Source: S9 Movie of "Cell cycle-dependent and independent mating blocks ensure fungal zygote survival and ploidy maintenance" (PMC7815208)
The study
The authors film Schizosaccharomyces pombe cells that mate when starved of nitrogen, and ask what the meiotic signalling proteins Mei3 and Mei2 do in zygotes, the cells formed when two gametes fuse.

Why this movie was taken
It compares DNA replication during mating in wild type and mutants. Six genotypes are shown, each as a pair with DIC on the left and eGFP-Pcn1 on the right. Left half, top to bottom: WT, sme2Δ (lacks the Mei2-binding meiRNA), mei4Δ. Right half: mei3Δ, mei2Δ, mei3Δ mei2Δ. Pcn1 is a replication fork component; its signal is evenly nuclear outside S-phase and forms bright foci during DNA replication. Fluorescence is displayed inverted, so signal is dark on a light background. Any red arrowheads are added by the authors. Wide-field microscopy of cells on nitrogen-free agarose pads; the printed clock runs from 00:00 to 18:10 h:min over 110 frames, about 10 min apart. Scale bar 5 µm.

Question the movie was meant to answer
In each genotype, do zygotes show signs of DNA replication after the cells fuse, and when?

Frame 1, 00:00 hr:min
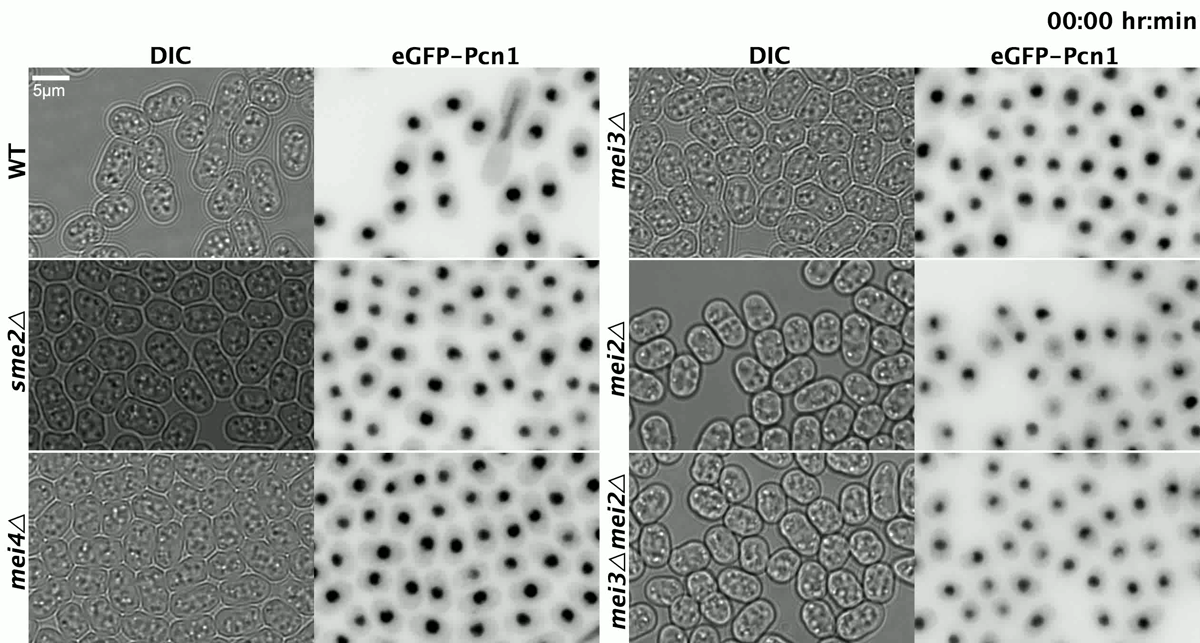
Starved of nitrogen, fission yeast stop proliferating, usually in G1 with unreplicated DNA, and become gametes of two mating types, P and M. Partners court by pheromone, fuse, and then fuse their nuclei. From other work, fusion brings together mating-type factors that switch on Mei3; Mei3 inhibits the kinase Pat1, releasing the RNA-binding protein Mei2, which drives premeiotic S-phase and meiosis. The meiRNA from sme2 helps Mei2 later, and the transcription factor Mei4 acts further downstream. Removing each component asks which ones a zygote needs to replicate after fusion, and whether a zygote that cannot enter meiosis replicates anyway, perhaps by returning to a mitotic-type cycle.

At present nearly all cells in the six genotypes are short, separate gametes, each with one compact nucleus evenly filled with Pcn1. I see no convincing replication foci, so these cells are outside S-phase, although even Pcn1 cannot by itself distinguish G1 from G2. The clearest exception is in wild type, where a long cell holds a stretched streak of Pcn1 in paler cytoplasm. It is probably an earlier-formed zygote already in meiotic prophase, when the "horsetail" nucleus is pulled back and forth, so its S-phase may already have passed. A similar streak at the edge of the *mei4Δ* field suggests an early zygote there too.

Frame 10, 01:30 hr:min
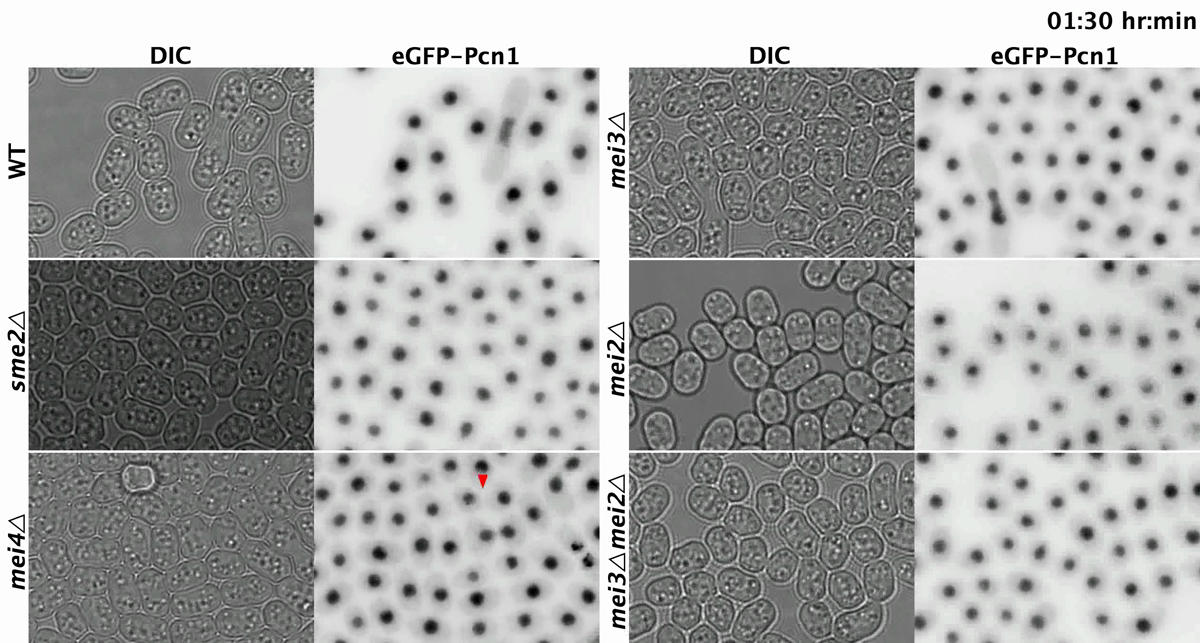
The first gametes are now fusing, and this begins without Mei3. In *mei3Δ*, two neighbouring nuclei still lay apart at 00:30; by 00:40 they faced each other in one elongated cell with raised cytoplasmic Pcn1, and by 01:10 they had joined into a drawn-out pair of masses. These gametes joined their cytoplasm and brought their nuclei together within about half an hour, which fits Mei3 acting after mating. The fused nucleus has no replication foci 50 minutes after fusion.

In wild type, the streaked nucleus keeps changing position and extent and is now shorter, supporting the horsetail reading; it may be nearing the end of prophase.

In *mei4Δ*, the authors' arrowhead probably marks a mating pair whose nuclei are still even. Near the edge of the field, two approaching nuclei have just broken into intense Pcn1 specks together, probably the first premeiotic S-phase seen here; that would fit Mei4 acting after replication, but needs confirming. Another *mei4Δ* cell collapsed and its nuclear Pcn1 faded, so it has probably lysed.

Most other cells, including *sme2Δ*, *mei2Δ* and the double mutant, remain gametes with evenly nuclear Pcn1.

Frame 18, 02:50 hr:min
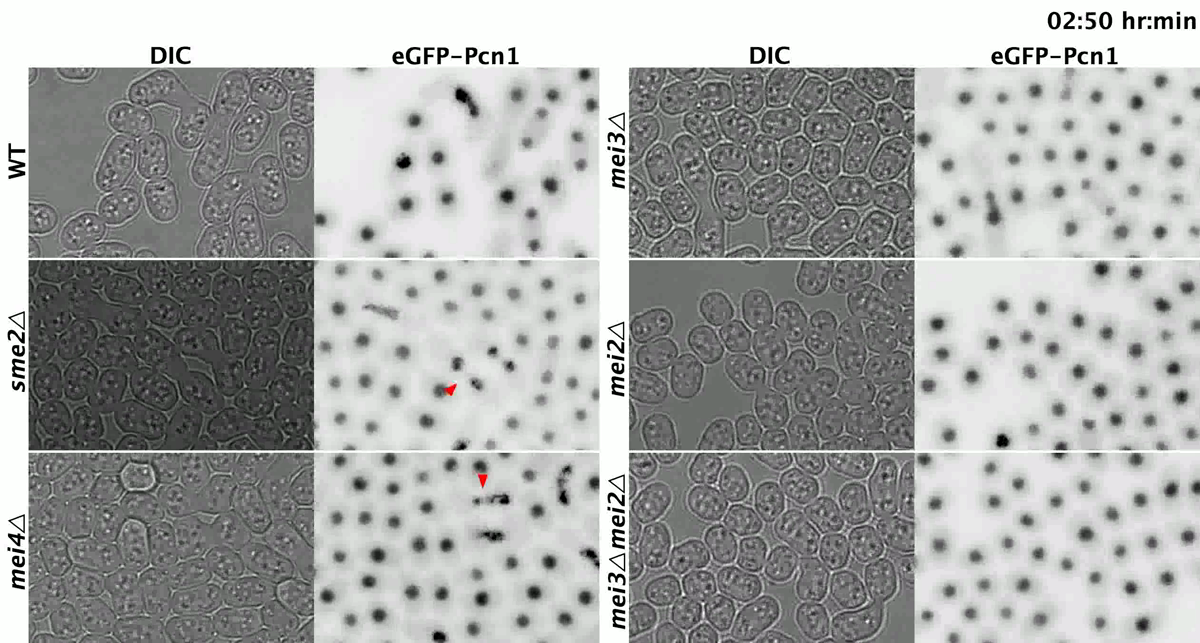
Newly fused zygotes are now entering premeiotic S-phase in wild type, *sme2Δ* and *mei4Δ*, so neither meiRNA nor Mei4 is needed to begin replication. In *mei4Δ*, the arrowheaded partners' nuclei broke into Pcn1 foci at 01:40 while apart, joined, then drew out into a moving, still-speckled streak; the pair below followed. Horsetail-like stretching therefore begins before replication foci have gone. In *sme2Δ*, two pairs near the new arrowhead have foci in separate nuclei that had paled just before, probably as their cytoplasms joined. An earlier *sme2Δ* zygote, speckled since 02:10, is now a fainter streak.

The oldest wild-type zygote has divided its nucleus: the streak shortened and split into two masses by 02:00, as in meiosis I. A newer one now has intense foci.

Some unmated cells still cycle. In wild type and *mei3Δ*, single nuclei stretched and parted within one cell while releasing Pcn1 into the cytoplasm, probably last mitoses. Single nuclei in a wild-type cell and a *mei2Δ* cell also carry foci, from about 02:00 and 02:20. Foci therefore report any S-phase, not only a zygote's.

The first *mei3Δ* zygote still lacks foci 130 minutes after fusing, and the double mutant looks unchanged.

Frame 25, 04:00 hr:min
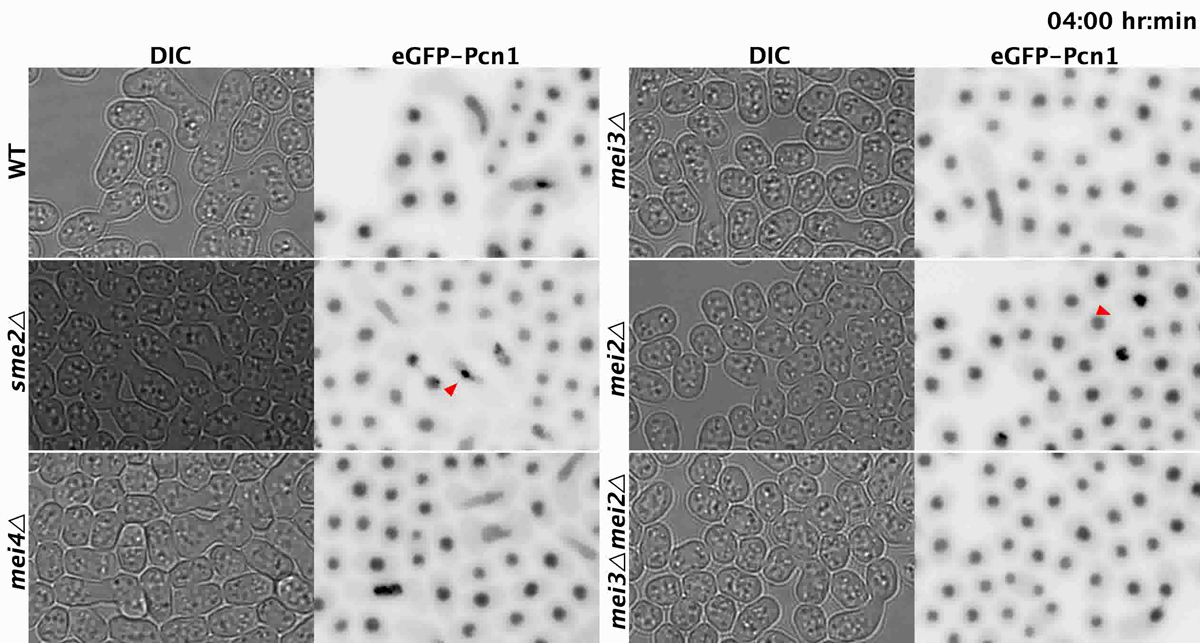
The first replication-like signal tied to a marked pair has appeared in *mei2Δ*. Two neighbouring nuclei beside the new arrowhead were even at 03:40, showed clumps at 03:50 and are intensely clumped together now. Synchrony suggests that two newly fused partners entered S-phase, though I cannot resolve their fusion in DIC yet. If so, Mei2 is not essential to start replication, unlike the block before premeiotic S-phase reported for *mei2Δ* (PMC6170507), and Mei3 probably acts through a second route. Another *mei2Δ* pair, with nuclei now linked by a thin bridge, shows no foci.

*mei3Δ* supports this contrast. A second pair has joined cytoplasm and nuclei by 03:40, and both zygotes now carry an elongated but even Pcn1 mass; the first has gone 200 minutes without foci. Karyogamy therefore does not itself trigger replication. The double mutant also shows no clear foci, though a few of its unmated cells divided their nuclei.

In *mei4Δ*, the marked zygotes lost their foci by 03:20 and became smooth horsetail-like streaks, so S-phase also ends without Mei4, while another zygote lower down has just begun. In wild type, the oldest zygote reached four small nuclei by 03:20, completing meiosis II; the next has smoothed after S-phase, and a newer one still replicates. Foci persist in *sme2Δ*.

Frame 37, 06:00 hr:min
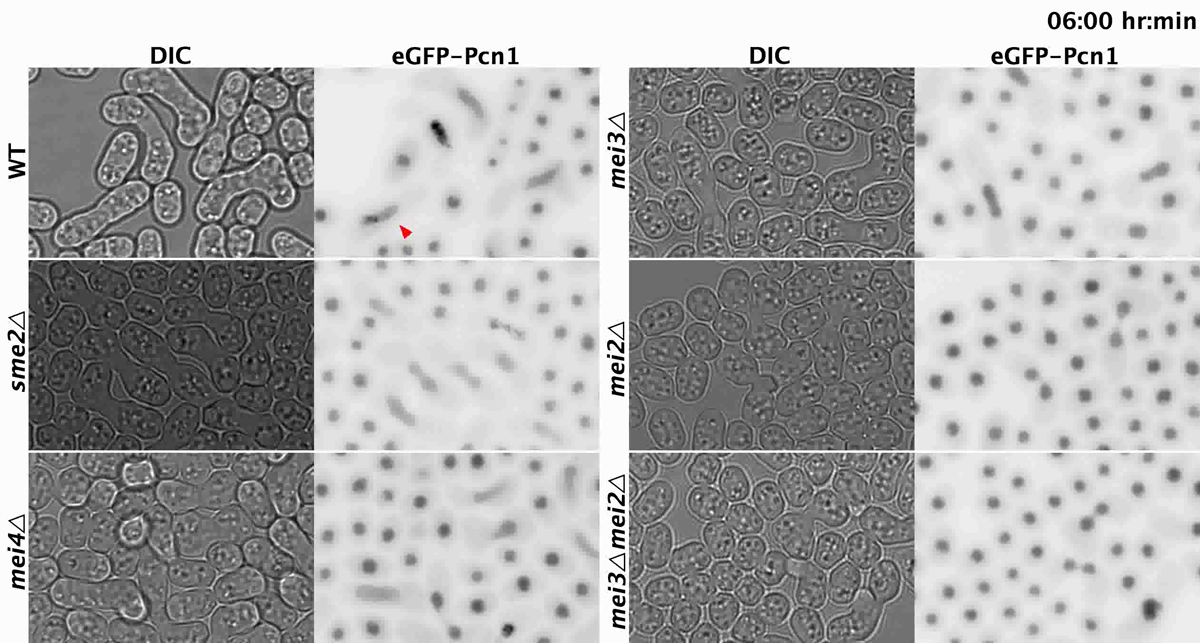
Wild-type gametes now show the whole course of premeiotic S-phase. The newly marked partners' nuclei were still even at 04:20, formed Pcn1 foci while separate at 04:30, joined by 04:50, stretched while speckled, kept a few foci at 06:00 and are almost smooth. A second pair began at about 05:30 to 05:40. Replication thus precedes nuclear fusion in these wild-type pairs too and takes roughly 90 to 100 minutes.

The marked *mei2Δ* nuclei kept their foci until about 05:20, became strung together by a speckled thread at 04:50, and are now two even, paler masses linked by a thin bridge within one pale cytoplasm. This strengthens the zygote reading, and S-phase apparently starts and ends without Mei2, in about the wild-type time. There is no horsetail streak, so replication probably occurred without normal progress into meiotic prophase. The other linked *mei2Δ* pair remains even.

*mei3Δ* zygotes, now including two further pairs, remain even; the first has gone 320 minutes without foci. In the double mutant, two nuclei linked at 04:20 and merged by about 05:00 into one large, dense nucleus without distinct foci, and a second pair's nuclei have linked. Several *sme2Δ* zygotes and the later *mei4Δ* zygote finished replication and became smooth streaks; one *sme2Δ* zygote remains speckled.

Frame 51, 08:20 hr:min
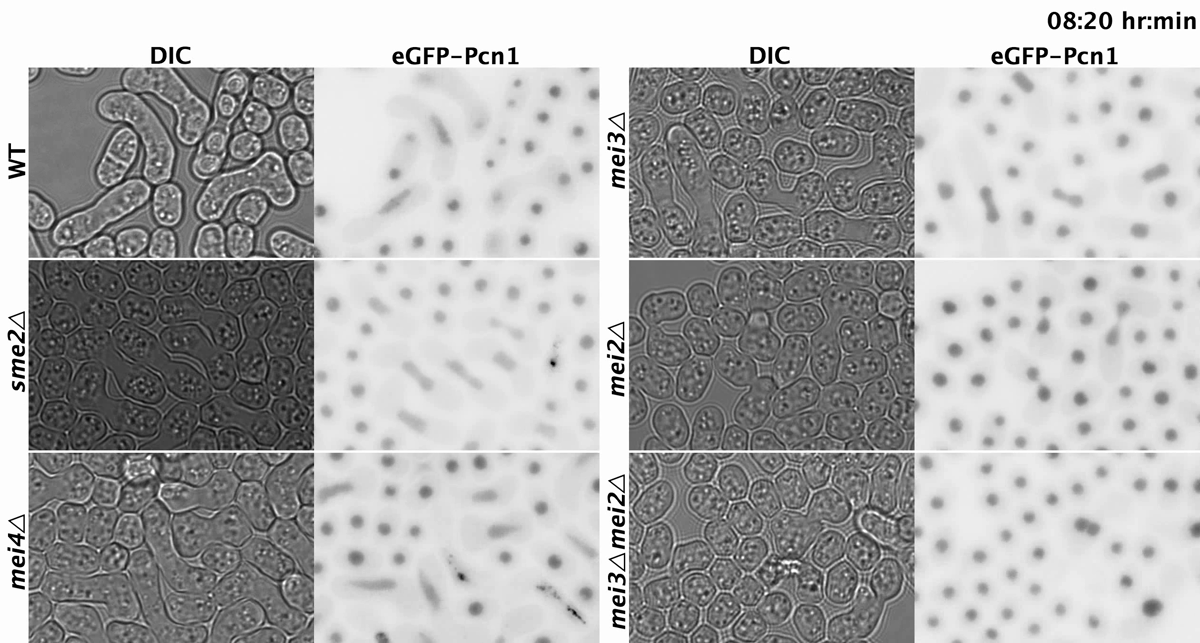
Wild-type zygotes are moving from replication through horsetail prophase into the meiotic divisions. The marked zygote was smooth by 06:20 and still stretches two hours later. The second pair kept strong Pcn1 foci until about 07:10 and smoothed by 07:30, so its S-phase took about 100 minutes. The two zygotes that had replicated by 04:00 shortened their streaks and each gave two rounded nuclei at 07:30 to 07:40, consistent with meiosis I, and rounded, spore-like bodies fill the oldest zygote. A neighbouring unmated cell, the one that carried foci from about 02:00 to 03:40, split its nucleus at 07:40 and now shows a septum: a last mitotic cycle in a starved cell. A lone *mei2Δ* cell, with foci until 04:20, likewise divided its nucleus at 07:00.

Late pairs in *sme2Δ* and *mei4Δ* repeat the sequence. A *sme2Δ* pair formed foci in separate nuclei by 06:40 and is down to one intense spot, while several new *mei4Δ* zygotes have replicated or are replicating now.

*mei3Δ* zygotes hold even, often dumbbell-shaped nuclei, the first now 460 minutes without foci, so this looks like a sustained block. Double-mutant nuclei have come together without foci, and one pair that had joined nuclei has faded and broken up, so it probably lysed. *mei2Δ* zygotes show no new replication; DIC now resolves an open neck between the marked partners.

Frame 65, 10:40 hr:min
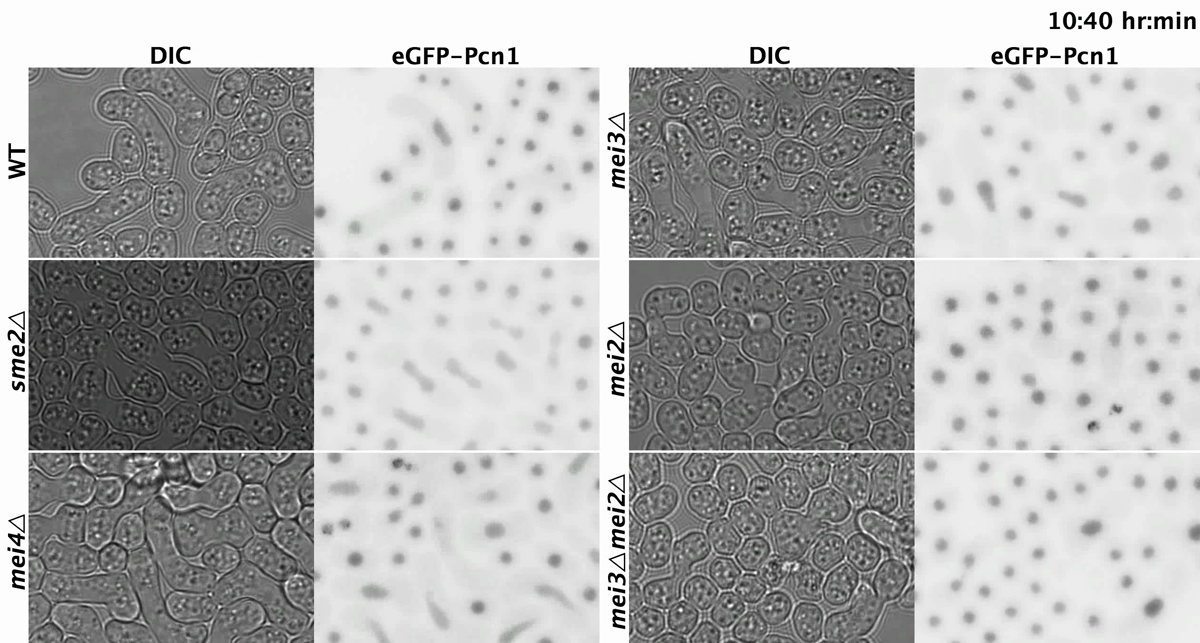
Meiotic genotypes continue to recruit late pairs into replication, and *mei2Δ* now gives a second case. DIC showed these *mei2Δ* partners joined by an open neck at 09:50; their nuclei, faintly bridged but even at 10:30, carry intense Pcn1 clumps together at 10:40. Fusion therefore preceded S-phase by at least 50 minutes. This repeat strengthens the view that a *mei2Δ* zygote can start S-phase, yet two other fused *mei2Δ* pairs, paired since about 04:00 and 06:10, remain even, so replication without Mei2 is not assured. In *mei4Δ*, two new pairs went from even to speckled within about 20 minutes, while the zygotes replicating at 08:20 smoothed and kept shifting streaked nuclei without dividing.

The late *sme2Δ* pair lost its foci by about 08:40 and became a dumbbell. *sme2Δ* nuclei stay elongated but hardly move, about 0.1 µm between frames against about 0.6 µm in *mei4Δ*, consistent with the known arrest after premeiotic S-phase (PMC6170507).

In wild type, two zygotes reached four small nuclei by about 09:00, completing meiosis II, and the marked zygote split its nucleus at 10:00, as in meiosis I; the second pair still holds a streak.

*mei3Δ* zygotes remain even, the first now about 600 minutes without foci, and the double mutant's large nuclei likewise show none, suggesting that replication in *mei2Δ* depends on Mei3.

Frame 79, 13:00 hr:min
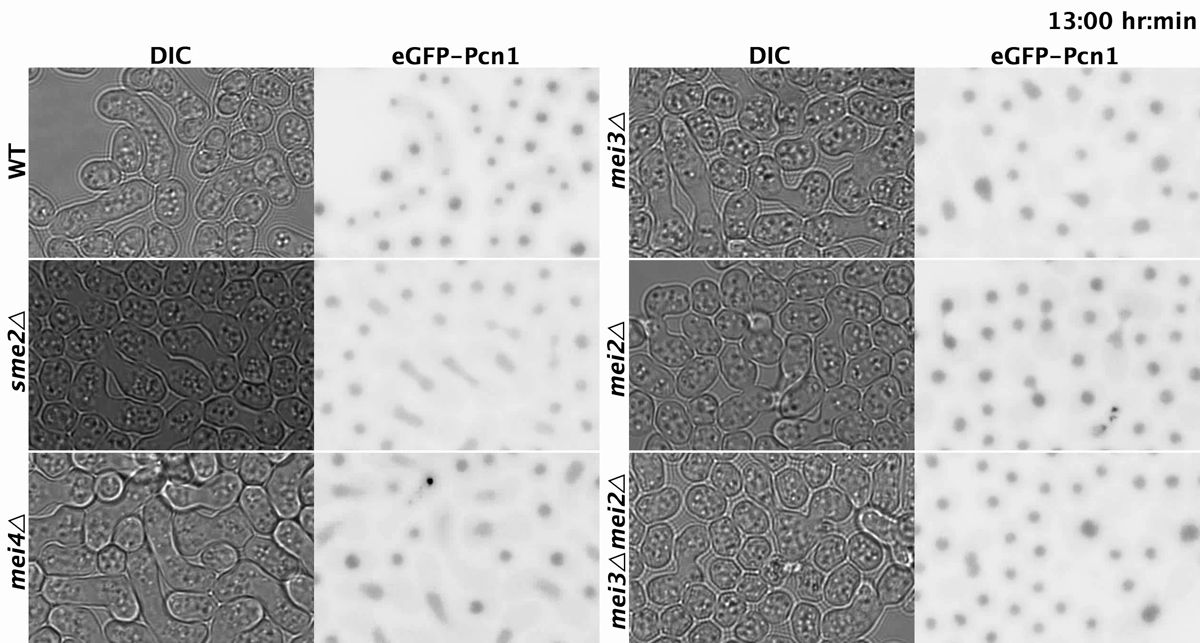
Wild-type zygotes are completing meiosis. The lower long zygote, with two nuclei since 10:00, released Pcn1 into its cytoplasm at 11:10 and held a row of four small nuclei by 11:30, consistent with meiosis II. The curved zygote divided its streak at 11:20, and by 13:00 has exchanged two masses for several small spots. Neither shows foci between divisions, as expected without another S-phase.

In *mei4Δ*, one pair formed Pcn1 foci in separate nuclei by 11:00, joined by 11:20, stretched while speckled, and now retains one intense spot with a few specks, probably late-replicating DNA. Two other zygotes smoothed by about 12:40. None visibly divides, so *mei4Δ* arrests after replication.

The second *mei2Δ* pair confirms sustained replication-like foci: specks bridged its nuclei by 11:10 to 11:20, and they remain speckled after at least 140 minutes, longer than the first pair. The first pair, smooth since 05:30, is changing: its masses have paled and blurred.

*mei3Δ* zygotic nuclei are rounding into large, even masses, the first now 740 minutes without foci, and double-mutant zygotes also lack foci. *sme2Δ* streaks remain practically motionless, supporting a stall after S-phase.

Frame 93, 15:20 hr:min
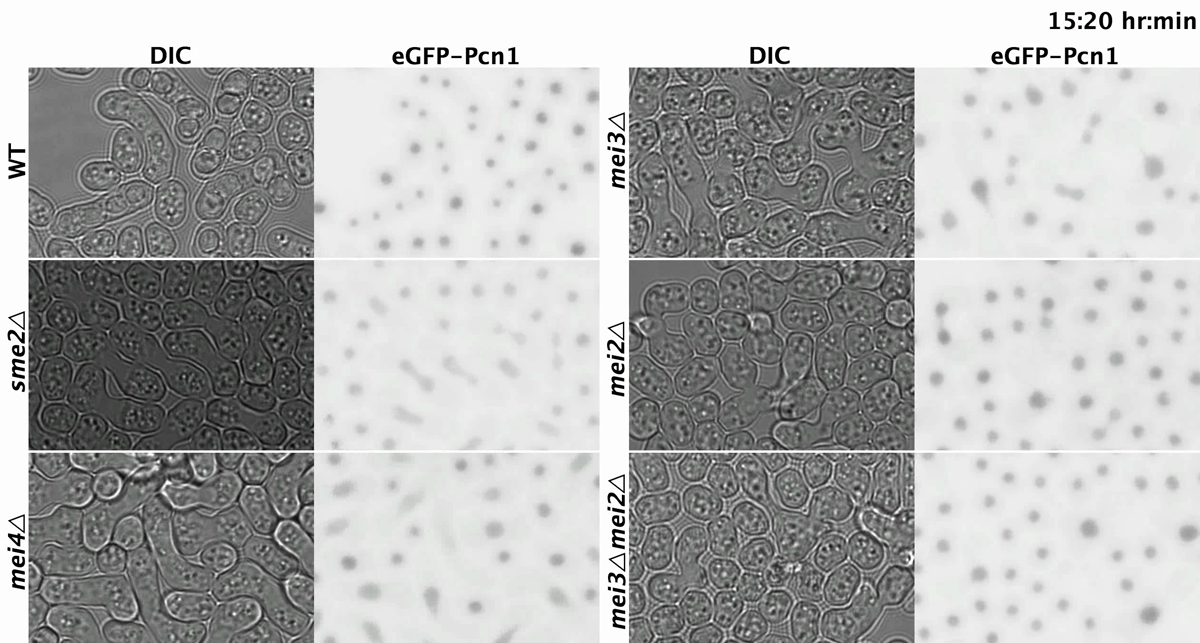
A *mei2Δ* zygote that replicated has now parted its nuclei as if dividing. The two masses of the first pair, bridged for about eight hours and some 4.5 µm apart, moved to 9 µm apart between 12:50 and 13:30; the bridge vanished, each mass became compact and richer in Pcn1, and DIC shows a faint wall across the neck from about 14:00. Two nuclei and a septum suggest a mitosis-like division rather than meiosis, though separation of incompletely fused nuclei could look similar. Its neighbour, which never showed foci, has merged its nuclei instead without dividing.

Zygotes that were replicating late have finished S-phase. The second *mei2Δ* pair dwindled from several Pcn1 foci to one intense spot by 13:20 and had none by 13:40, so its S-phase lasted roughly three hours. In *mei4Δ*, the last intense specks vanished by 13:20, and the nucleus became a long, smooth, shifting streak. A single surviving spot in both genotypes probably marks DNA that replicates last, perhaps the rDNA.

Two further *mei3Δ* pairs have drawn their nuclei together with even Pcn1. The first zygote is now 880 minutes without foci, and double-mutant nuclei show none either.

Wild-type zygotes keep their small post-meiotic nuclei. Late *sme2Δ* partners at the field's edge formed foci together at 15:00, so replication still starts without meiRNA.

